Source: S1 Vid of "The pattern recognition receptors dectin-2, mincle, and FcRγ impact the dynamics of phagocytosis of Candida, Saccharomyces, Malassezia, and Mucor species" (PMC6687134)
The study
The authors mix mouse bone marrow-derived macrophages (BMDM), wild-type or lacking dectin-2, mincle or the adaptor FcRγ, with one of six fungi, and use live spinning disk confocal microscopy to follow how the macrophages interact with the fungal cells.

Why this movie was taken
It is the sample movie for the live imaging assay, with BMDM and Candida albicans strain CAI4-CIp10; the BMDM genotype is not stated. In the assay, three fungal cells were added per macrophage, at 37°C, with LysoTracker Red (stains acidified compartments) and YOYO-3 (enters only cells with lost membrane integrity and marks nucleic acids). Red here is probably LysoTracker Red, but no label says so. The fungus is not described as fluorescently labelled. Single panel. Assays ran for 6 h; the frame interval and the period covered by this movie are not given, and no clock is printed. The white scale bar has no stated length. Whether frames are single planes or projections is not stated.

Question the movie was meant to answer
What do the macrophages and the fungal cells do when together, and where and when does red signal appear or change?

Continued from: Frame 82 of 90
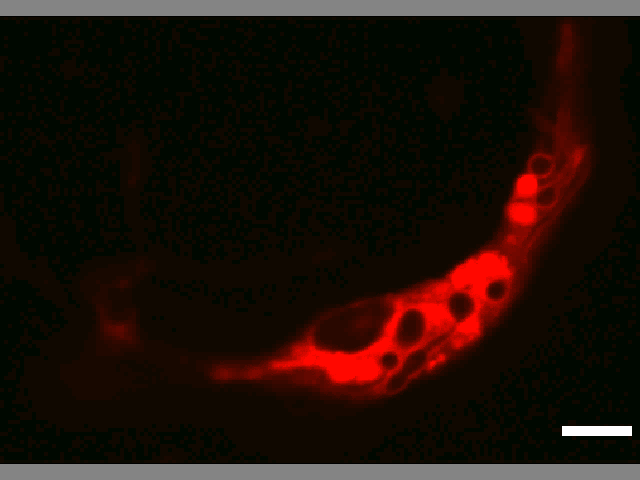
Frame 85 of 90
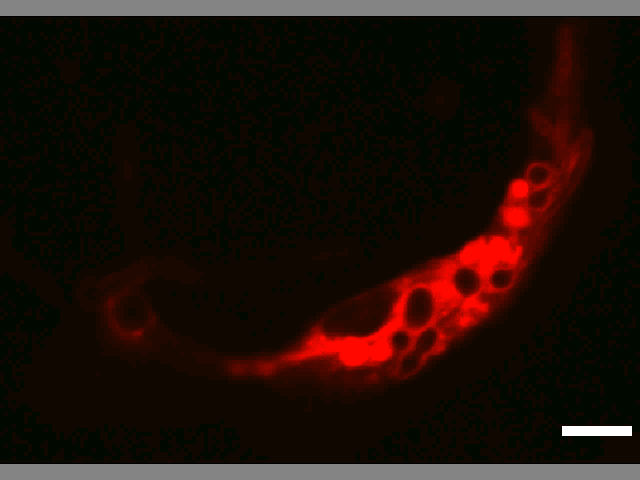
The macrophage wraps the yeast body of the filamenting Candida. The acid signal beyond the trailing strand closes from a cup into a complete ring around that yeast, while the strand connects directly to it and signal begins to creep along the base of the hypha. A phagocytic cup advancing around a yeast whose hypha still projects would look like this. In other macrophages, phagosomes left open around long hyphae do not retain acid dye (PMC5897098), so the ring may mean local sealing or acid lysosomes packed around the cup. Closure in depth cannot be judged. The enclosed yeast has begun to shift toward the macrophage, as if pulled.

The cell also shortens from both sides: its packed lumens move toward the long process while rings and solid bodies there move toward the body, and the trailing side is drawn forward. Actomyosin contraction fits better than separate cargo transport. The two solid bodies touch and part again without fusing.

The joined flank compartment does not keep lengthening and settles as a short, two-lobed profile with a waist, fitting a budding yeast or two touching vacuoles. In the long process, a blunt-ended, parallel-sided tube and a straight arm stand out, probably hyphae enclosed by the cell.

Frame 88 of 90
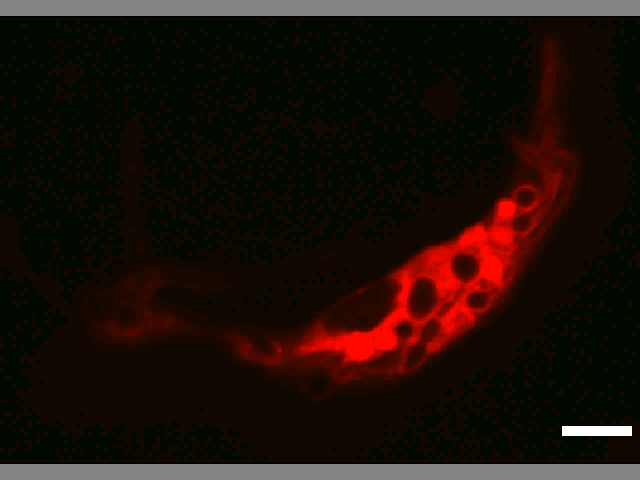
The macrophage tightens its hold on the filamenting Candida. The strand thickens toward the ringed yeast, and acid signal forms a sleeve along the adjoining hypha, whose far parts remain faint and uncovered. Partial uptake, with the yeast enclosed and the filament still projecting, fits best. The enclosed yeast now sits about half its width closer to the cell than before capture, so some pull is likely, though the ring flattens and its outline blurs.

The cell also closes the gap between its process compartments and its lysosome-rich body. Rings and solid bodies move bodyward in order, while the large leading lumens shift toward them, until the acid signal becomes nearly continuous. Contraction still fits best, and contact does not show fusion. The inner solid body dims while its outer neighbour stays bright, perhaps through dilution, acid loss or leaving focus.

The flank lumen seems to slide rearward, but a second, dim lumen appears beside it for one frame, so identities are uncertain. The two-lobed compartment vanishes and returns with its waist, so its loss was probably focal. A dim lumen appears at the cell's rear margin, perhaps a newly contacted yeast. Most rims in the body persist without clear rupture.

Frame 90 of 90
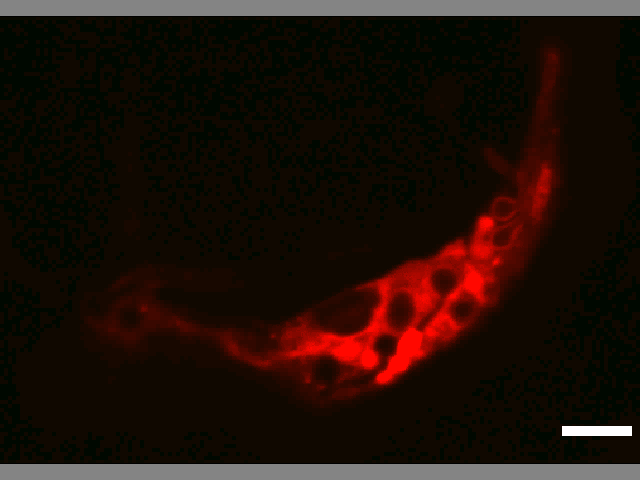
The macrophage converts its two-lobed flank compartment, dark and thin-rimmed until now, into a densely acidified body. This happens within one frame, lasts to the end, and roughly keeps the elongated outline, while neighbouring lumens stay dark. Dye entering a budded or elongated yeast that has lost integrity fits this shape-preserving filling well; lysosomal fusion with a vacuole, lysosomes sliding over it, or a local focus change remain possible. YOYO-3 would be needed to show fungal death.

Lumens and process rings drift rearward together by similar amounts, so the cell shifts as a unit rather than shortening further. Its widening rear spreads around a dim lumen that moves little and gains a partial rim, either an existing compartment or a yeast just being enclosed.

The trailing strand now runs almost continuously to the captured yeast, and acid signal strengthens along the base of its hypha. The yeast body appears enclosed but the filament is not, so uptake is incomplete at the end. Acid signal also gathers suddenly in the long process beside the straight arm, perhaps through refocusing or filling. No phagosome rupture is evident, and the hypha outside is partly held rather than cleared.

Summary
Macrophages enclose Candida in phagosomes, which normally acidify and fuse with lysosomes. This macrophage begins with a diffuse central pool of acidified compartments (frame 1), which tightens by frame 7 as pale, yeast-sized bodies settle nearby. Between frames 15 and 25 its margin spreads over several of these, and dark lumens with acidified rims appear in the same places, until at least six are packed together. Between frames 28 and 32 two rimmed compartments join the body, probably by motor transport and then cell reshaping. Lysosomes later crowd between the lumens (frames 38–45). From frame 45 to frame 90 several lumens fill with dense signal, one at a time, while neighbours stay dark. Meanwhile a yeast left outside germinates from about frame 20; one hypha advances by about four yeast widths between frames 29 and 56. The trailing process finally wraps that yeast (frames 80–90). Throughout, the cell shortens and shifts back and forth. Elapsed times are unknown because no frame interval is given.

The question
The movie answers much of this. Acid signal is central at first (frames 1–7), then outlines round lumens in body and processes (frames 19–28), surrounds them densely (frames 41–45), and takes the place of some lumens (frames 45, 53, 63, 69 and 89). From frame 71 to frame 90 the brightest area falls to about a third while overall signal hardly changes, so it becomes patchier rather than fainter. The macrophage engulfs yeast near its flank and shorter process (frames 15–25), although cup closure is not resolved there. The fungus outside forms hyphae that grow toward the cell. Acid signal gathers on its yeast body at frame 80, forms a cup at frame 81 and a ring by frame 85, then extends along the base of the hypha, which still projects at the end. The fungus shows only as faint outlines, so which dark lumens hold yeast remains partly inferred. No rupture is evident. Death of fungus or macrophage cannot be proved without an identified YOYO-3 signal, and the genotype is unstated.

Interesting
1. Lumens fill individually while neighbours stay dark (frames 45, 63, 69 and 89), often keeping their outline. LysoTracker entering Candida has been used elsewhere as a sign of fungal death (PMC11482207), so yeast may be dying one by one. I am fairly sure the changes are local and moderately sure of this cause. Fluorescent Candida, a separate YOYO-3 channel and z-stacks would distinguish death from vacuole filling and focus shifts.

2. The yeast outside filaments freely, then is captured by its round body with the hypha still projecting (frames 80–90). Macrophages elsewhere hold long hyphae in incompletely sealed phagosomes behind an actin cuff, and these do not retain acid dye (PMC5897098). The ring here may be locally sealed or packed with docked lysosomes. I am confident of the wrapping, unsure of sealing. F-actin imaging and a membrane-impermeant fungal wall stain would test it.

3. Acidified tails, strands and tubes appear in the processes (frames 32, 53, 58 and 81–88). Activated macrophages form tubular lysosomes that need Arl8b (PMC6913987), but the later parallel-sided, blunt-ended tubes look more like enclosed hyphae. Confidence is low to moderate. LAMP1 imaging, a fungal wall stain and nocodazole would separate them.

